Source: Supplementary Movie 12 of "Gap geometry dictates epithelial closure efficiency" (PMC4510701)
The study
The authors grow sheets of MDCK (canine kidney epithelial) cells with damage-free gaps of defined shape, and also wound fly pupal epithelium. They ask how the shape of the tissue edge relates to two ways of moving it: cells crawling on the substrate with lamellipodia, and contraction of an actomyosin cable shared by edge cells (purse-string). They call the edge positively curved where tissue protrudes into the empty area and negatively curved where it is concave.

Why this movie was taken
It complements the small shaped gaps with a model wound, where a sheet faces a large open area and edge shapes are not imposed by a stencil. The substrate is coated with 20 µg/ml fibronectin, the study's standard dose; no drug is mentioned. Single panel, transmitted light (apparently phase contrast), no fluorescent marker. The cell sheet is at the top and cell-free substrate below. One image every 30 min, 60 frames; no clock or scale bar is visible in the frames supplied, and time since wound opening is not stated.

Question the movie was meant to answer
How do the shape and position of the sheet's free edge change over time, and does movement differ between places along it?

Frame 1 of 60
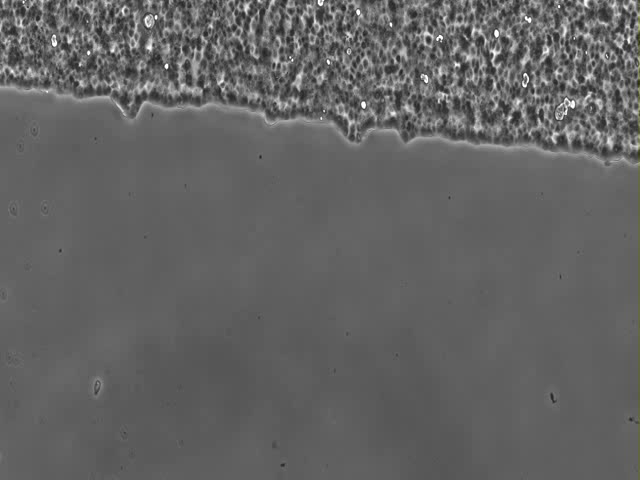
The MDCK sheet is a confluent epithelium whose cells are held together by cadherin junctions and anchored through integrins, here to a fibronectin-coated substrate. Where the sheet ends, border cells have neighbours on one side only. From other work, such cells can respond in two ways: they can push out Rac- and Arp2/3-driven lamellipodia and crawl, pulling followers through their junctions, or they can share a contractile actomyosin cable that draws concave stretches of edge forward and tends to hold back convex ones. With open substrate ahead and no imposed outline, the experiment asks whether local edge shape goes along with local movement.

At this point the sheet is densely packed, with small, tightly apposed cells right up to the margin, so it has probably spread little so far. Its edge is nearly straight, interrupted by a few short, pointed projections only a few cells wide (positive curvature) with shallow concave stretches between them. These could be early leader-cell outgrowths or irregularities left when the gap was opened; one frame cannot tell. Broad, thin lamellipodia are not evident at this magnification, and actin is unlabelled, so any cable remains inferred. Scattered bright, rounded bodies on the sheet are probably dividing, extruded or dying cells.

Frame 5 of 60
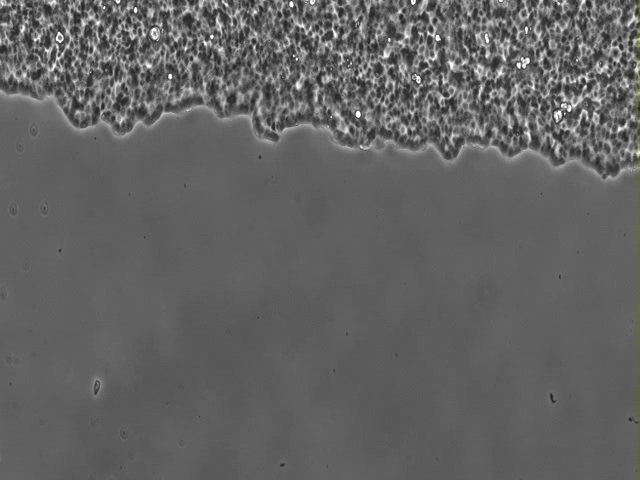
Over these two hours the border cells begin to advance in groups, not as a uniform front. The formerly straight margin on the right breaks into a row of blunt outgrowths, each a few cells wide, whose tips move outward while the troughs between them stay almost where they were. New outgrowths arise on previously smooth edge, so at least these are active, not relics of gap opening. Probably some border cells gain traction on fibronectin through lamellipodia and pull joined neighbours along, while a shared cable may restrain the rest; neither structure is resolved here.

Narrow hollows behave differently from broad ones. The notch between the two central projections largely fills in although their tips gain little, and the cleft beside the left-hand projection deepens as a second lobe grows, then becomes shallower. The broad concavity between lobes hardly advances. Filling could reflect cable contraction at strong negative curvature, or simply neighbouring lobes spreading and merging; this movie cannot yet separate them.

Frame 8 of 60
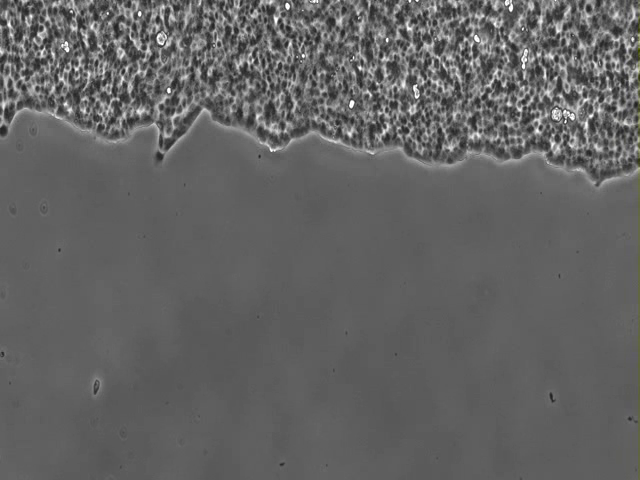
The sheet now makes two kinds of advance: a few border cells break out as narrow fingers while older teeth broaden and their neighbours catch up. The fastest finger emerges from the broad concavity that had hardly moved, so negative curvature did not prevent outgrowth there. Its dark tip cell advances quickly for the first hour, then more slowly, while the notch on its inner-sheet side stays almost fixed. A second finger appears at the left margin of the field. Probably these tip cells crawl by lamellipodia, pulling junction-coupled neighbours into line. The straight flank from tip to notch suggests an edge under tension, perhaps along an actomyosin cable, though stretched cells alone could produce it.

Elsewhere, the paired left-hand lobes merge and the sharp central tooth becomes a blunt lobe, mainly because the edge beside it advances more than its tip. This smoothing fits either cable contraction in the hollows or lateral crawling; outlines alone cannot separate them.

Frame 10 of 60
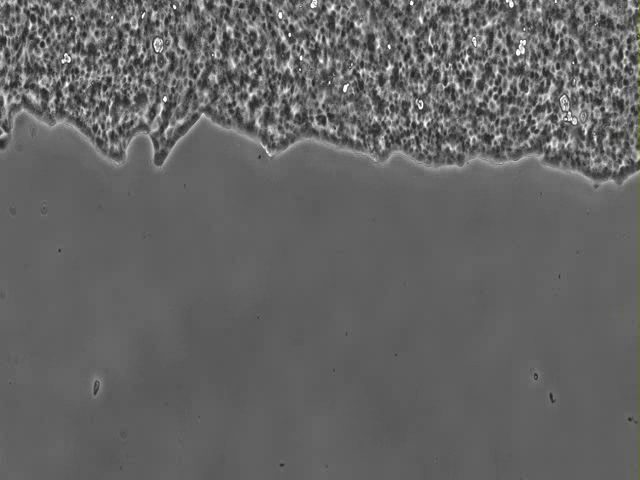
The fastest advance passes from the first finger to its neighbour: the border cells of the broad merged left-hand lobe drive it forward steadily and draw it to a point, until it almost draws level with the finger, whose tip slows and blunts. Probably new tip cells have gained traction and are pulling junction-coupled followers, while the first finger is held back by its cohesive neighbours. Cells just behind both outgrowths appear more elongated along the direction of advance, consistent with pulling.

Between them, the sharp-cornered notch becomes a smooth, rounded arch whose top moves forward less than the new tip. Such rounding is what a tensed edge spanning two anchored outgrowths would produce, possibly an actomyosin cable, though cells spreading along the flanks could do the same.

Elsewhere progress is modest. The right-hand tooth barely advances as neighbouring edge catches up, whereas the central lobe becomes pointed again, so its earlier smoothing was temporary. Positive curvature therefore does not by itself set speed.

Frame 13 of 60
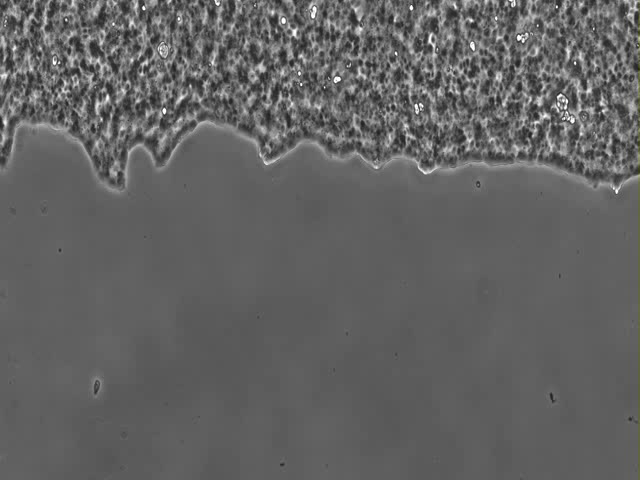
The sheet now separates into advancing outgrowths and smoothing hollows. Over these 90 minutes the border cells of the merged left-hand lobe carry it well past the first finger, whose tip has essentially stopped, and the outgrowth at the left margin also lengthens. The lobe's tip stays blunt and several cells wide, so its advance is probably collective, with crawling cells at the front and junction-coupled followers behind.

The broad concavities beside these outgrowths change mainly in shape: their angular corners become smooth arcs that move forward less than the lobe. The small undulations on the right-hand margin also flatten into one shallow arc. Such smoothing fits tension along the edge, probably from a shared actomyosin cable, although lateral spreading could contribute.

Border cells also form a small new point on formerly gentle edge beside that arc, and the right-hand tooth sharpens. Outgrowth is thus still being initiated, while the stalled finger again shows that protruding shape alone does not guarantee speed.

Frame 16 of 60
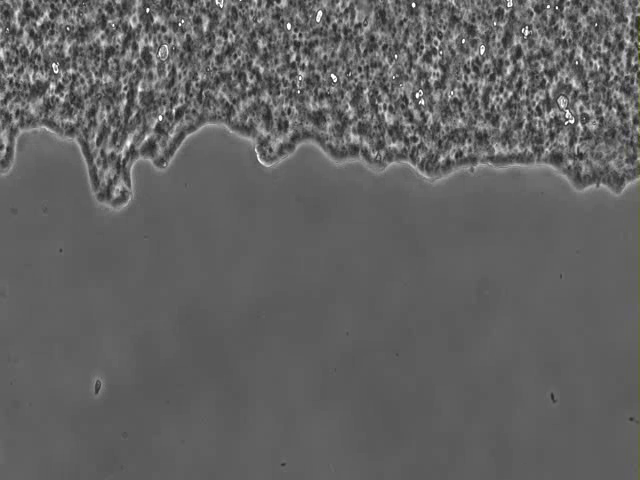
The leading border cells keep pulling the left-hand lobe out, turning it into a finger with steep flanks. Its tip gains most in the first hour, then slows as it broadens and squares off, so several cells now share the front. Cells in its shaft and behind its base look larger and elongated along the direction of advance, suggesting that crawling tip cells stretch followers through their junctions.

The narrow arch between this finger and the stalled first one moves forward clearly, while the first finger's tip stays put and the broad concavities on either side barely advance. Faster filling at tighter negative curvature fits purse-string tension, although cells spreading from the converging flanks remain possible. Cable tension has not simply smoothed every hollow: the left concavity's corner beside the long finger, described earlier as rounding, has sharpened again.

Elsewhere, the sharp central tooth swells sideways into a rounded lobe without gaining ground. On the right margin, the new point loses its sharp bright tip and broadens into a blunt lobe, while at the far right a second tooth grows from the shoulder of edge beside the existing one. The shallow arc between them hardly moves.

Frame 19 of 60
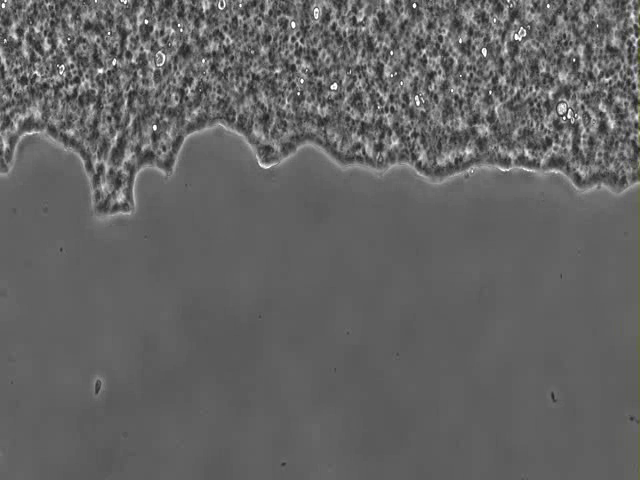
The border cells now slow the long finger's forward run and reinforce its base. Its tip gains only a little, mostly in the first hour, and squares into a flat front several cells wide, where one corner leads before the other catches up. Probably several border cells share traction there; the faint veil ahead could be a lamellipodium or partly phase halo.

Meanwhile the sharp corner where the left concavity meets this finger moves forward and rounds into a sloping shoulder, faster than the tip or the outgrowth at the left margin, which stalls. The narrow arch also advances and becomes a smooth curve. Both fit purse-string tension at strong negative curvature, though followers feeding into the finger could push the shoulder out too.

The first finger, stalled earlier, edges forward again as a sharper point with a steeper outer flank, while the top of the broad concavity beside it hardly moves. The central lobe's bulging side smooths into that concavity. Along the right-hand margin, movement is slight, so activity remains concentrated around the fingers.

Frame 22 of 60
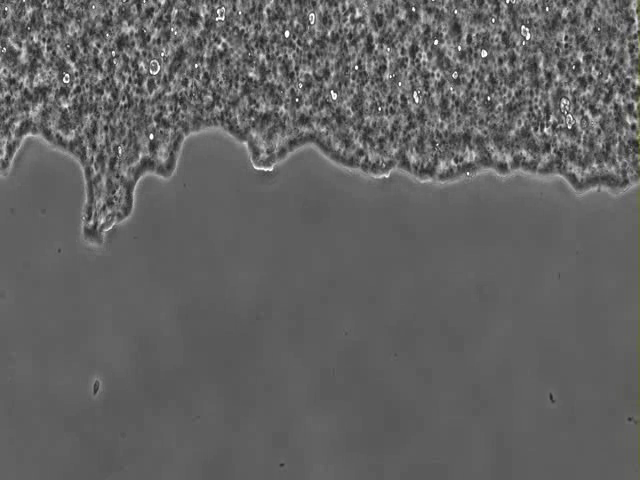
The long finger runs forward again, so its flat front was a pause in which the lead had not yet been settled among neighbours. The border cells at its left corner advance through all 90 minutes, fastest in the last half hour, while the right corner stays put; the blunt tip becomes a narrow, oblique one. Its dark, spread front probably belongs to one or a few leader cells crawling by lamellipodia. Beside them the edge turns bright and thick, so cells there may be rounding or ruffling and losing traction.

Rounded bodies lying on the sheet on both sides behind the finger shift forward and converge on its base, whereas those far to the right scarcely move. Followers are therefore probably drawn or pushed in from the sides.

The narrow arch advances more than the adjoining first finger's tip, becoming a shallow ledge, while the broad concavities hardly move. Right-hand undulations also flatten, partly as hollows fill. Both fit edge tension, but lateral spreading remains possible.

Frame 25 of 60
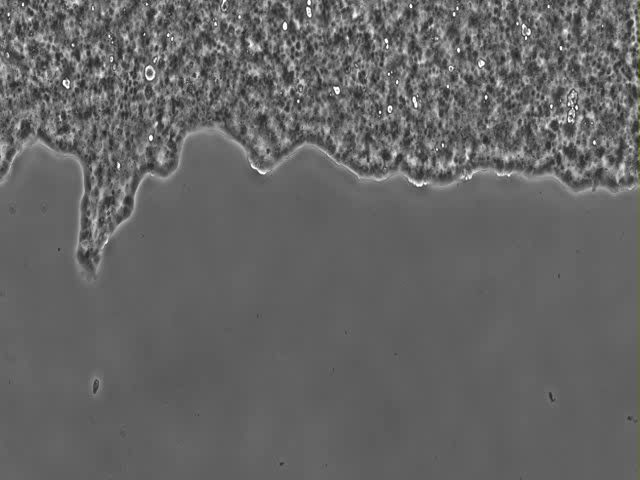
The leader cells at the tip of the long finger keep it running, and the rest of the finger stretches behind them. The tip advances in all three intervals, more slowly in the middle one, and its dark front ends in a ragged, thin fringe, consistent with lamellipodial crawling by one or a few cells. A rounded body riding on the shaft moves forward less than half as far as the tip, while one near the finger's right base hardly moves. Extension therefore probably relies on followers stretching as well as on cells flowing in, a qualification to the earlier convergence.

The old right corner still stays put, so the edge between it and the tip lengthens into a straight, oblique flank. A taut edge would look like this, though cable tension is not shown. The neighbouring ledge creeps forward and nearly flattens, while the broad concavity beyond does not move.

Border cells also reshape the central lobe from blunt to pointed with little net gain. Thick, bright rims appear at changing places along the right-hand margin without sustained advance, perhaps ruffling that fails to gain traction.

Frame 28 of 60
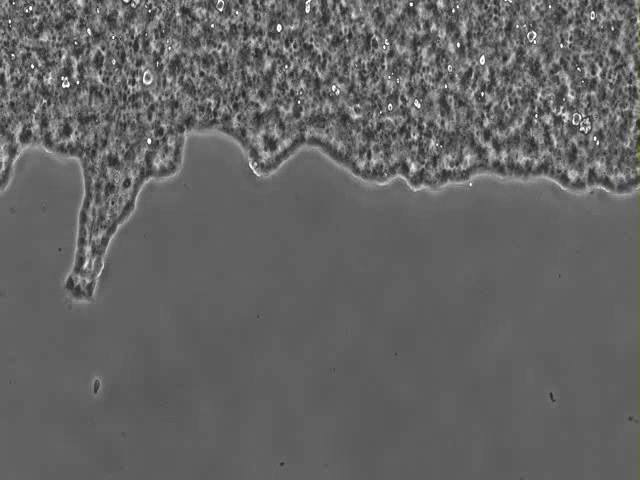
The long finger's front widens again, so leadership at its tip alternates between a narrow lead and a shared one. The tip gains little in the first half hour, most in the second, then slows as its dark cells fan sideways into a flat front, broader than the neck behind. Several border cells probably now crawl on fibronectin-coated substrate in diverging directions. The sharp step on its right flank smooths into a straight slope as the hollow below it fills, which fits edge tension or followers spreading outward.

The left concavity's top loses its peak and moves forward modestly, alongside the neighbouring outgrowth. The wider concavities and central lobe barely move, so a concave edge alone does not bring rapid filling.

Bright rims on the right margin fade without sustained advance; one speck remains just outside the edge, so some may have been shed material, not ruffles. A cluster of rounded bodies there tumbles forward while nearby bodies stay put, so such bodies are imperfect tracers, weakening the earlier evidence for inflow into the finger.

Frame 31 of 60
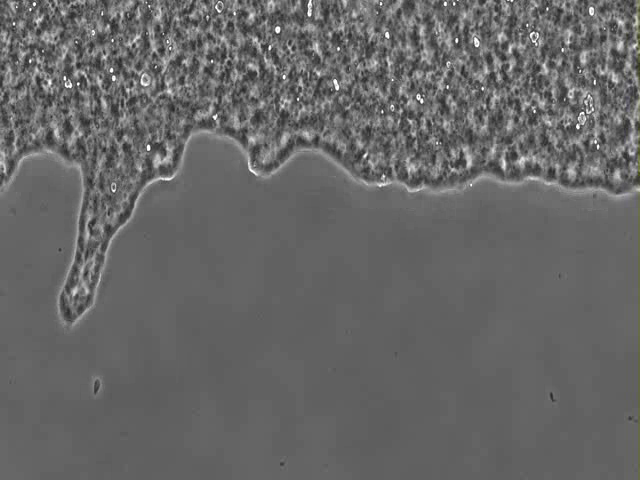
The long finger resolves its shared front in favour of the border cells on its left side. The tip advances in every interval, slightly fastest in the middle half hour, while its flat front rounds and then becomes an oblique point bending left. Its head stays broader than the neck, so neighbours probably still crawl beside the leaders. A body on the upper shaft moves forward about a third as far as the tip, consistent with the shaft stretching, though such bodies are loose tracers: the right-hand cluster now tumbles partly backward.

The left concavity moves forward modestly as its corner by the finger rounds. The wide concavity right of the finger barely advances at its top, but its steep wall becomes sloping as the upper corner fills and the first finger's outer corner draws back. Filling plus retraction fits edge tension better than spreading alone, although that corner's bright rim could mean lost adhesion.

The central lobe holds position, while small notches on the right-hand margin fill, flattening it without much net advance.

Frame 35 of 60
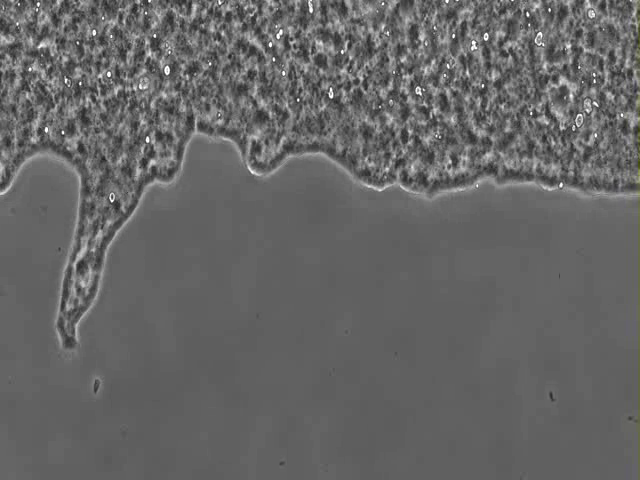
The long finger's lead passes to a very small group of border cells, possibly one, which advance as a narrow dark snout while their right-hand neighbours lag as a shoulder. The tip moves in bursts, mainly in the second and fourth half hours, and ends with a slightly flared front, so traction is probably intermittent lamellipodial crawling. A body on the shaft moves forward about half as far as the tip, and the neck behind the leaders thins, consistent with stretching of junction-coupled followers.

The wide concavity to the right barely advances. Its corner nearest the first finger, rounded before, sharpens again, and in the last half hour a thin bright line runs from that corner straight into the sheet; a similar line crossed the border cells at the top of the concavity an hour earlier. These are probably junctions opening or folds between cells pulled in different directions, which weakens my earlier case for cable-driven rounding there. The left concavity edges forward and the central lobe holds still.

On the right margin, a bright ruffled rim gives way to a small tooth, while the far end straightens as its hollow fills slightly.

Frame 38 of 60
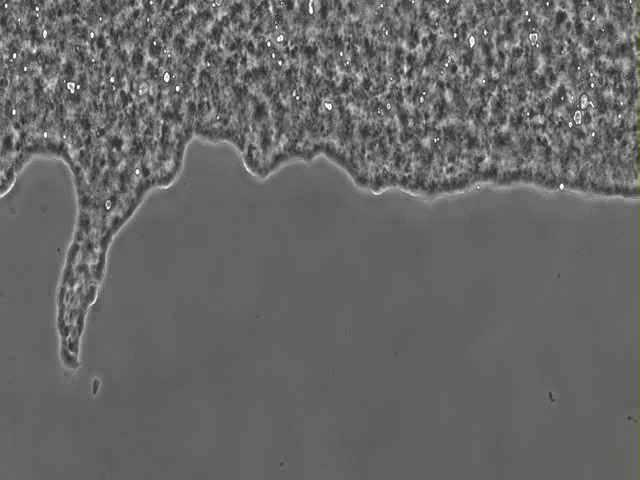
The tip cells keep the long finger crawling forward, mostly in the first hour, and followers now close up behind them. The leftward-bent snout straightens, and its narrow neck fills until head and lower shaft are nearly equally wide. A body on the upper shaft advances only about a third as far as the tip, consistent with continued stretching. Another, near the base, jumps forward farther than the tip, so it probably rolled over the sheet. On the right flank, lagging cells form a bright-rimmed bulge, perhaps ruffling or losing adhesion.

The bright line beside the first finger disappears within an hour, so it was a transient fold or gap, not lasting tearing. That finger's inner hollow nearly straightens, which fits edge tension, though followers could also push it outward. By contrast, cells beyond the central lobe advance on only one side of the hollow, turning its smooth arch into an off-centre peak. Concave edge therefore does not always smooth, and local crawling probably contributes. Right-hand notches fill with little net advance.

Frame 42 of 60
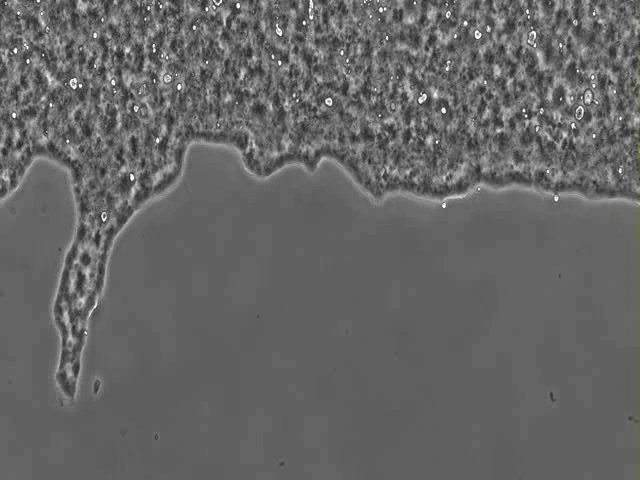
The border cells keep the long finger crawling forward in every half hour, while tissue behind it is reshaped into a broad supporting base. The tip ends as an oblique point with a ragged, thin fringe, consistent with lamellipodial traction by one or a few leaders. A waist reappears behind the tip as the shaft bulges leftward, so the earlier evening-out was temporary. A body near the finger's base moves forward about 40% as far as the tip and bodies deeper in the sheet barely move, again consistent with stretching of junction-coupled followers.

The first finger largely disappears as a separate outgrowth: its bright-rimmed shoulder blends into one smooth slope because the hollow beside it fills. Edge tension or followers feeding outward could do this. The left concavity instead narrows to a peak, mainly as the neighbouring outgrowth widens.

Beyond the central lobe, border cells push out a tiny tooth beside the off-centre peak, sharpening it into a notch. Local protrusion can therefore outpace smoothing, even on concave edge.

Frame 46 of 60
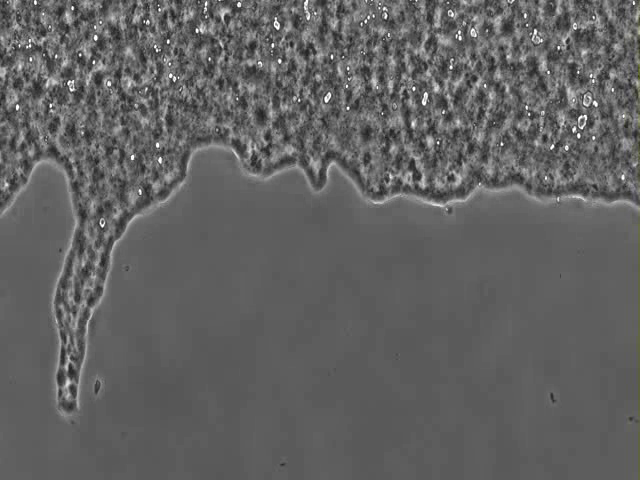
The border cells beside the off-centre peak turn their tiny tooth into a narrow new finger that lengthens in every half hour, outrunning the long finger's tip. It arose on concave edge, so local crawling probably outweighs any cable restraint there. The hollow between it and the sheet to its right deepens and rounds, its top moving forward only slightly.

The long finger still creeps forward, but its oblique point becomes blunt, so several cells probably share the front again. A body near its base advances about a third as far as the tip, consistent with continued shaft stretching.

At the base, the smooth right-hand slope becomes scalloped, with an outward shoulder and a sharper corner against the shaft. Followers spreading outward would explain this better than uniform edge tension, a limit to the earlier smoothing there. The outgrowth at the left margin advances mainly in the last hour, while the central lobe and much of the right margin change little.

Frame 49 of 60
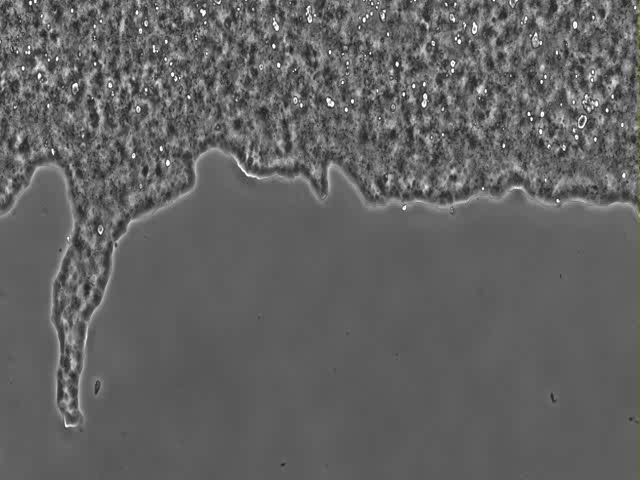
The tip cells of the long finger are slowing. The tip gains less in each half hour, and over the last hour its squared front gains a bright rim, so the leaders may be ruffling or partly losing adhesion. A body near the finger's base advances more than half as far as the tip, so the shaft is probably still stretching, though less than before.

Behind it, the base spreads sideways as well as forward. The scalloped right-hand slope becomes a straight edge, so the scalloping was temporary and weak evidence against edge tension. Yet its outer corner pushes into the wide concavity, narrowing it while the top moves forward only slightly. Tension could straighten the slope, but outward spreading better explains the advancing corner.

The small new finger also lengthens, fastest in the first half hour and then more slowly. The gentle hollow toward the central lobe fills and nearly flattens, whereas the tighter hollow on its other side scarcely advances. Stronger concavity therefore does not guarantee faster filling here; local crawling by the border cells probably matters too.

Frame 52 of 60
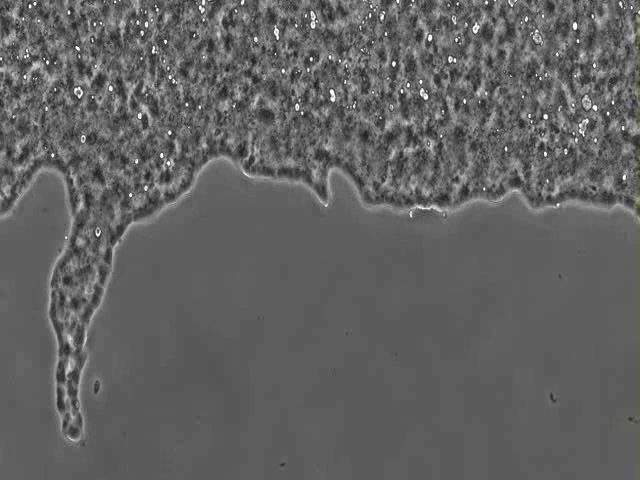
The sheet now fills the hollow behind the long finger while the tip cells keep creeping forward. The wide concavity's top moves forward steadily, in total about 60% as far as the tip, and its steep wall by the finger's base becomes a slope as the corner softens. This reverses the recent narrowing, and fits edge tension at strong negative curvature or followers spreading in. Bodies on the sheet behind shift forward unevenly, so they settle little.

At the tip, the squared, bright front becomes a small rounded end. It gains in the first and last half hours and slows between, so the earlier slowing was not a stall; traction is probably intermittent. The body near the finger's base now moves only about a sixth as far as the tip, consistent with continued stretching of the shaft.

The small finger advances modestly, and the tight hollow beside it fills less. On the right margin, a new ragged, bright rim, possibly ruffling, accompanies only slight advance.

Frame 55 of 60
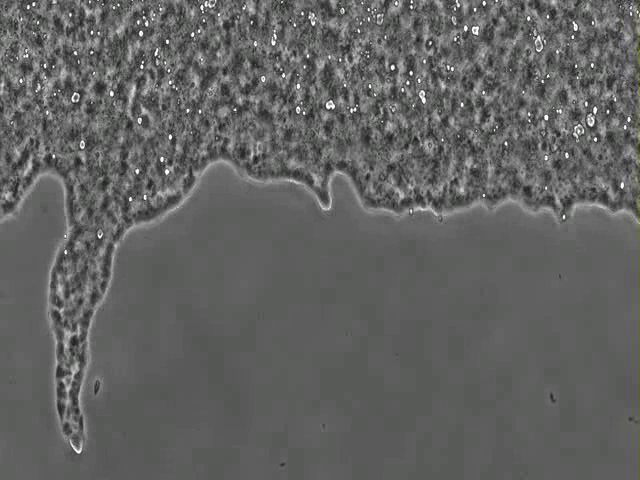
The border cells now fill one hollow as fast as the long finger lengthens, while other hollows lag. The long finger's tip cells creep forward, and their rounded front becomes an oblique point capped by a bright rim. One or two cells probably lead again, with a raised or ruffling front rather than a broad, flat lamellipodium. The body near the finger's base moves perhaps a quarter as far, so the shaft probably still stretches.

On the right margin, border cells fill a peaked notch into a shallow arch, advancing about as far as the long finger's tip. This fits purse-string tension at negative curvature, though spreading flank cells remain possible. The tight hollow beside the small finger gives no such support: it gains somewhat less than that finger, whose tip blunts. The wide concavity's top also advances only about a third as far as the long finger's tip. Concavity therefore still does not set the rate of filling by itself.

The ragged rim fades, leaving specks, so it was transient ruffling or shed material. Farther right, a tiny tooth appears in the last half hour, with a rounded body at its tip; whether it will become an outgrowth is unclear.

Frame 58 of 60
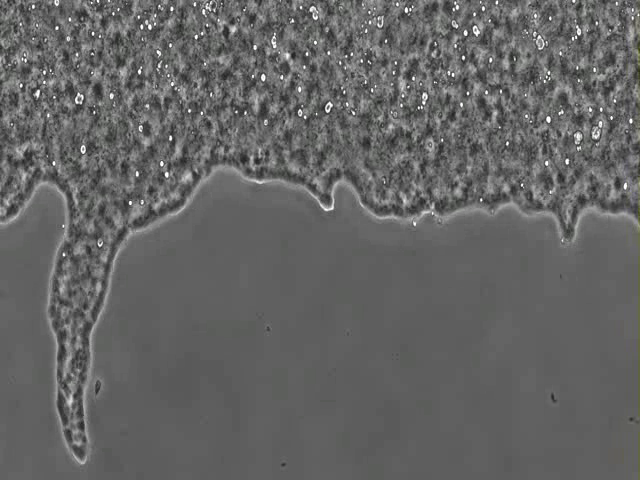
The border cells turn the tiny tooth on the right margin into a genuine finger, settling the earlier doubt about whether it would grow. Its tip advances most in the first half hour, then more slowly, gaining about twice as much as the long finger overall. The dark, narrow front and faint streaks converging behind it suggest a small group of crawling leaders stretching junction-coupled followers. The rounded body slips from the tip's centre to its side while growth continues, so it is probably a passenger.

The long finger's tip cells advance steadily, losing their bright rim and probably flattening again. The body near its base now moves about three-quarters as far as the tip, giving less support for shaft stretching, although such bodies can roll.

Meanwhile the small central finger almost stalls, while the tight hollow beside it and the left concavity move forward nearly as far as the long finger's tip. This fits purse-string tension at negative curvature, though inward spreading remains possible; protruding shape still does not predict speed.

